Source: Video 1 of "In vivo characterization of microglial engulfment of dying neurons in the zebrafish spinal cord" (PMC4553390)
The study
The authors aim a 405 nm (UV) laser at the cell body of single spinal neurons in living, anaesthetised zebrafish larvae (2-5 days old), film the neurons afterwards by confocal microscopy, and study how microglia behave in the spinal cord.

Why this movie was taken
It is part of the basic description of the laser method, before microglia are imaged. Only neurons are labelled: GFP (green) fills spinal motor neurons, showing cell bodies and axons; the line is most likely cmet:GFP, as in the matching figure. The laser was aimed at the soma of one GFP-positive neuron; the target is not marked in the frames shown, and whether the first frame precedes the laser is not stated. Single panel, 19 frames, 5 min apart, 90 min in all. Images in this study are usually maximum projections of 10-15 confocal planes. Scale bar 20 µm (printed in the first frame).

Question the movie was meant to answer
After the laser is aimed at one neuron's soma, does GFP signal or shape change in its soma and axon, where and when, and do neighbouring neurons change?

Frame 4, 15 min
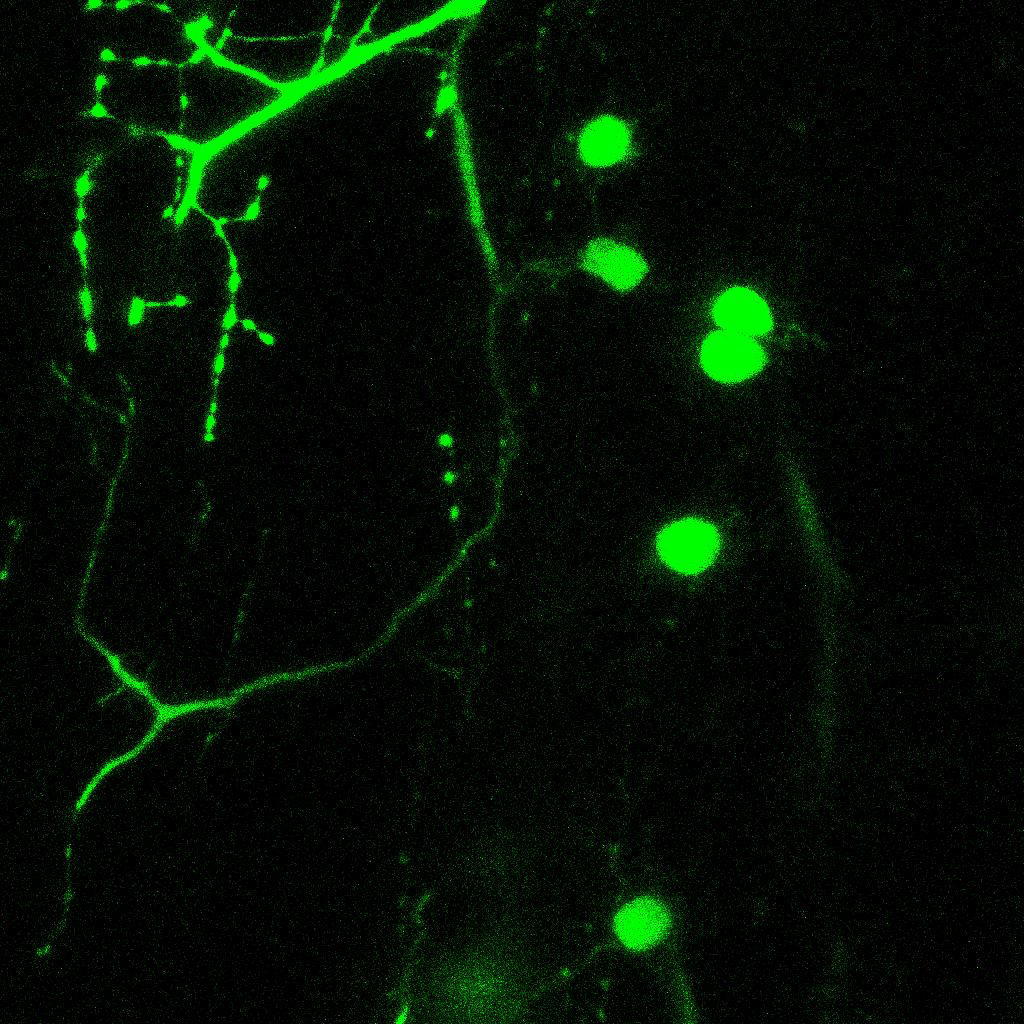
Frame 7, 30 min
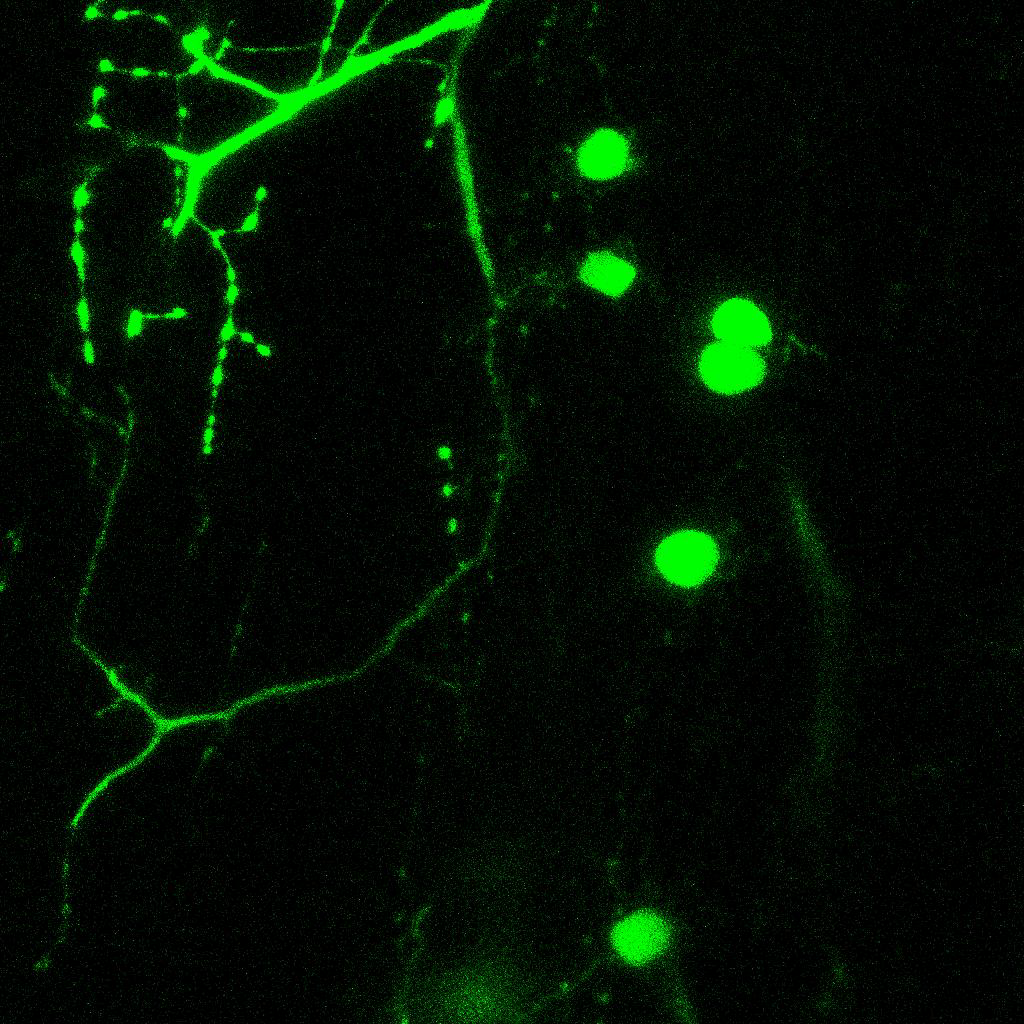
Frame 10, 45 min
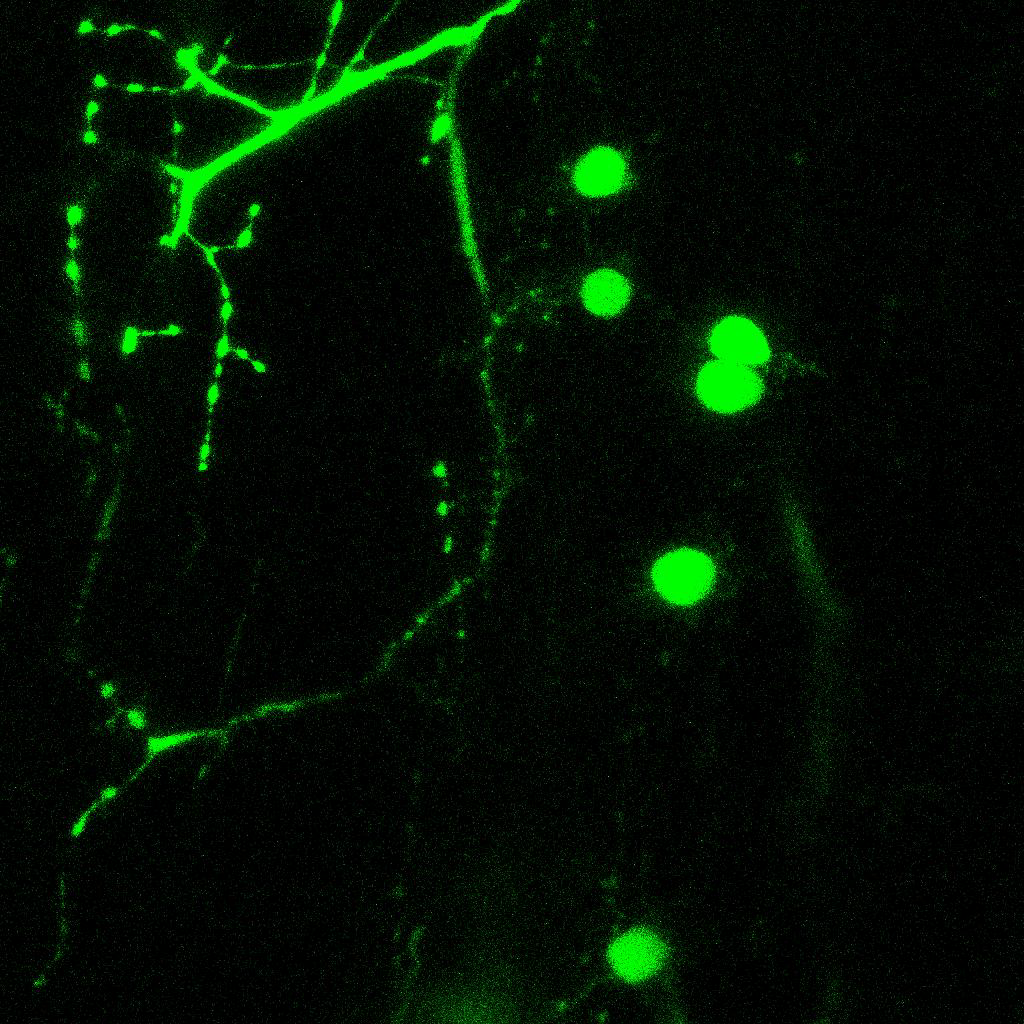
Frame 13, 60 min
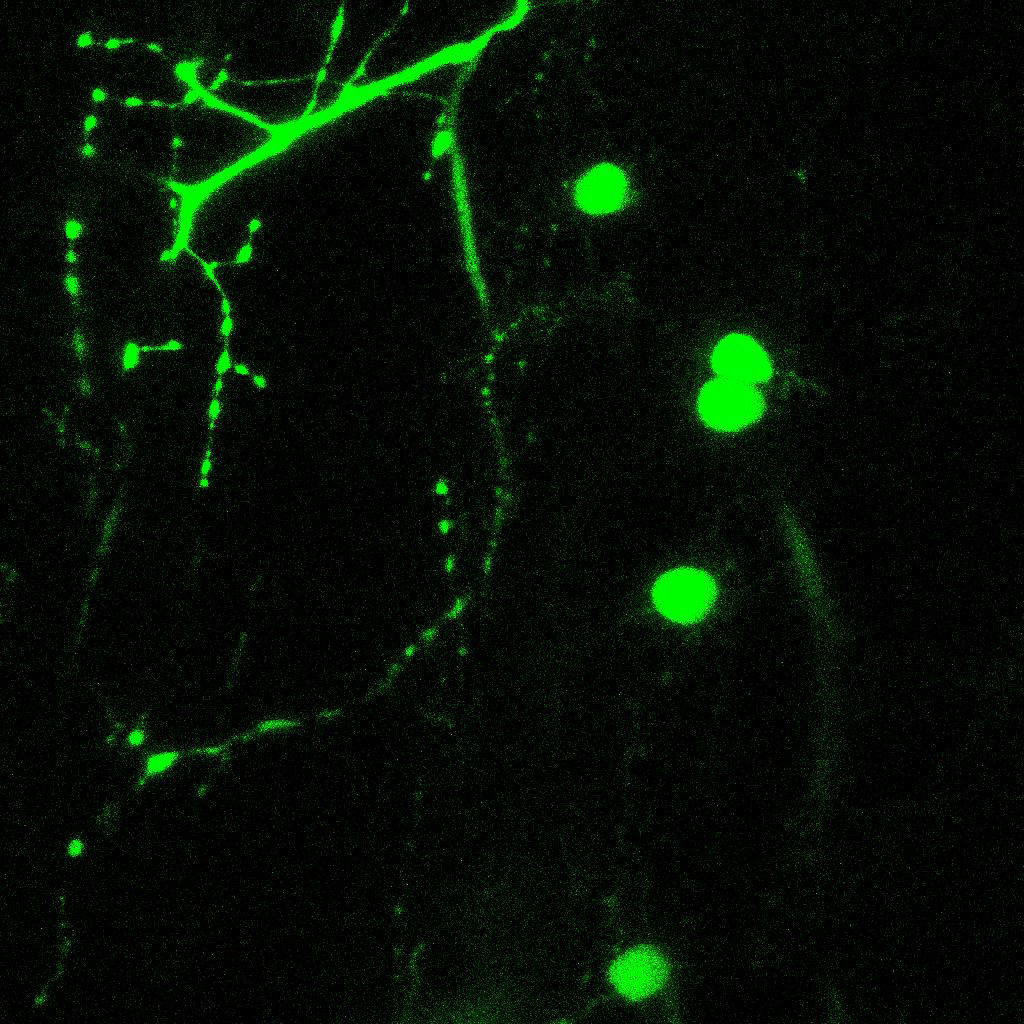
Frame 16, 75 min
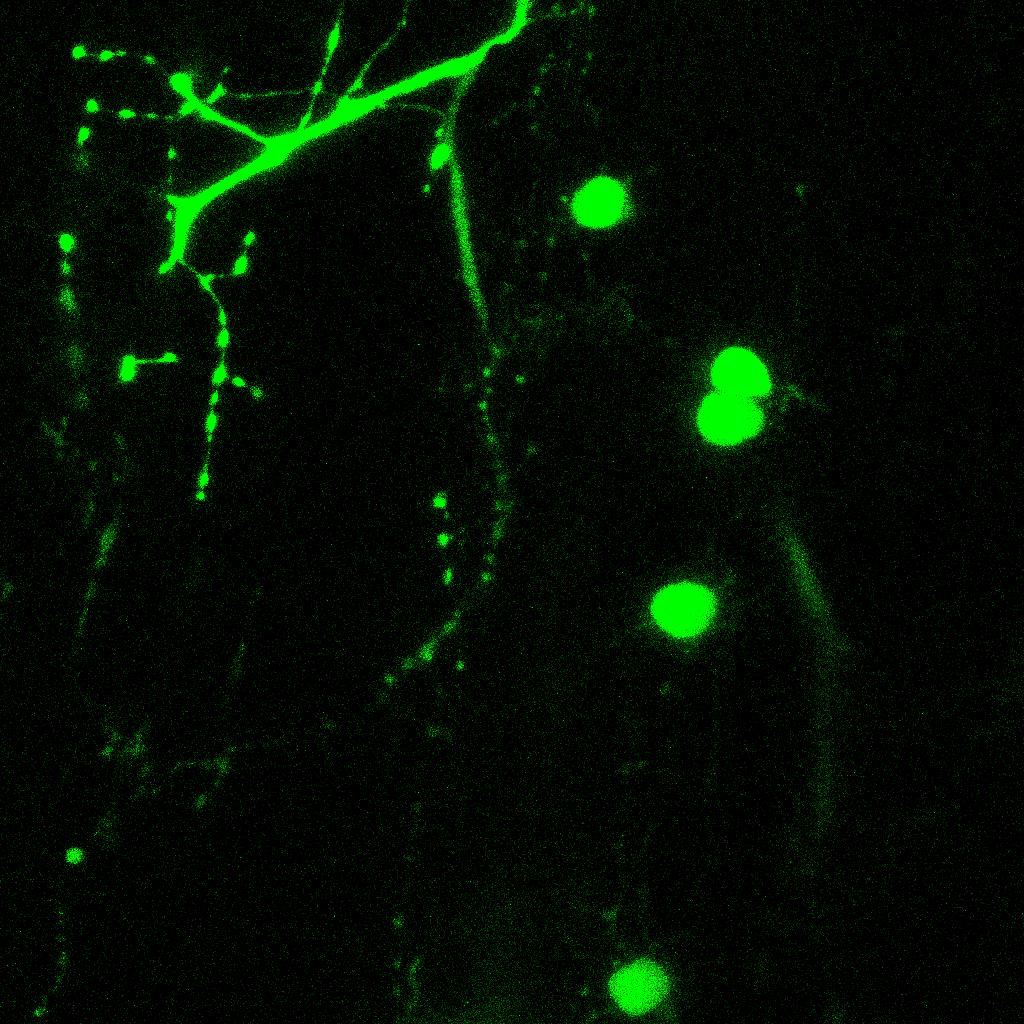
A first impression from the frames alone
Soma rounding and distal axon break-up fall in the same 5 min interval, after about 40 min of slow, locally graded damage. Frames: up to 40 min the soma is compact and angular, the axon near it is beaded, and the fork with both branches is continuous. At 45 min the soma is round and slightly dimmer, and both distal branches are swollen and broken. By 50 min the soma has lost its GFP. Known: a damage front carried by transport or diffusion should reach distal parts later than the soma. Inference: a threshold failure shared by the whole cell, such as ATP depletion, depolarisation or a calcium surge, could trigger both ends almost together. The axon break-up would then precede visible soma lysis rather than follow it. The 5 min interval cannot show which end moved first.

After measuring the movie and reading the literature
Dying neuron's body and far axon change together
In one laser-injured zebrafish motor neuron the cell body rounded up and the far axon branches broke apart between the same two frames, before the cell body lost its fluorescence, but the only other neuron that could be checked shows a death marker spreading slowly from the cell body to the axon end.

Two neurons in this paper can be judged, and they disagree. The idea of a whole-cell trigger needed a repeat, faster imaging and calcium, ATP or dye reporters. The repeat came out against it; the others cannot be run here.

A motor neuron whose cell body is hit by violet laser light could die outward from the body, or fail everywhere at once. In the main movie (1 of 1 neuron) the soma turns round and the distal fork breaks up between frames 9 and 10. Soma aspect ratio drops from 1.35 to 1.06 while two neighbours stay at 1.16-1.27. In the same gap shape change rises at least four-fold in the fork and branches, over three-fold in the stem, clearly in the mid axon and about seven-fold in the soma; untargeted cells and axons do not move. The fork lies 97 um along the axon; it is continuous in frame 9, droplets with gaps in frame 10. The soma loses its GFP only by frame 11.

Several measurements go against one clean step. The axon nearest the soma shows none and is beaded from about frame 7. Larger changes come later, piece by piece: the fork wedge at frame 14, droplets at frame 16. The faint far ends do not step. Early dimming is partly bleaching, since the soma recovers by frame 5.

In Video 2 Annexin reaches half its rise at 24-32 min by the soma, about 50 min in mid axon and 84 min at the axon end: the travelling front the first reader named as refuting. It is another neuron and another readout (lipid exposure), so it does not exclude synchronous break-up of the cytosol in this cell. I give a cell-wide or fast-spreading trigger in this one cell about 40%, a front from the soma also about 40%. The mechanism is untested.

The source paper partly has it. The Fig 2 legend puts fragmentation before soma GFP loss, and Fig 2C is this very frame, read as anterograde spread. Its stamps (49, 63, 81 min) disagree with the movie clock for matching frames, so 'about 40 min' is unsafe.

Ordered failure ending in fragmentation (PMC8612704) and fragmentation starting near, far or everywhere in cut axons (PMC7677840) are known. What is left as new is the measured coincidence of soma rounding with distal break-up, in one neuron. A sound observation, a weak lead.

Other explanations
1. Damage front from the soma, its last stretch too fast for the sampling or coinciding with rounding: about 40%. For: Video 2 Annexin half-rise 24-32 min at soma, 48-52 mid axon, 60-76 further out, 84 at the end; beads near the soma come first in Video 1. Against: no order between mid axon and fork in Video 1. Video 2 reads lipid exposure with a membrane label, so cytosol break-up could differ.
2. Independent local failures that coincide by chance: about 16%. For: pieces later fail singly (frames 14, 16), no step nearest the soma. Against: four regions in one gap.
3. Movement, focus or display artefact: about 4%. Against: neighbours and untargeted axons flat, changes persist.
Side point: brightness grading in frames 2-9 is at least partly bleaching and GFP redistribution (soma about 254 in frame 1, 96 in frame 2, 195 by frame 5); only beading and soma shrinkage support 'slow graded damage'.

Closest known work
Nearest: PMC4553390 (source, opened): same cell, same order of fragmentation and soma loss, read as anterograde. Left as new: only the quantified coincidence of soma rounding with mid-axon and branch break-up, in 1 neuron.
PMC7677840 (passages opened): cut mouse cortical axons in vivo; of 32, 10 began near the lesion, 11 at the far end, 5 along the whole length, 3 in the middle, 3 at both ends. Simultaneous or distal onset is thus known; differs in having no damaged soma.
PMC8612704 (passages opened): cut cultured sensory axons; ATP loss, mitochondrial failure, calcium influx, lipid exposure, permeability loss, fragmentation. Same kind of end-stage; no soma coupling.
PMC6096729 (passages opened): same laboratory and UV method; neuron 'loses its integrity initially in the cell soma', with blebbing axons. Stated order differs.
PMC8012537 (review, passages opened): cites KillerRed motor neuron death; original not opened.
PMC549193 (abstract opening only): debate on anterograde, retrograde or simultaneous fragmentation.

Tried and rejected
Drift or focus jump at frame 10: rejected. First Video 2 trace missed the axon and was discarded; redrawn in a check, where one dim segment (300-360 px) gave a late, unreliable half-rise of 68 min. Videos 3-5 as repeats: axon not resolvable. A 7 min frame interval fits Fig 2C (63 = 9 x 7) but not 2D (frame 14 by eye); a late clock or a long first gap fits better, unproven. Searches for soma-versus-distal timing after soma photodamage gave no direct match, titles and abstracts of open papers only.

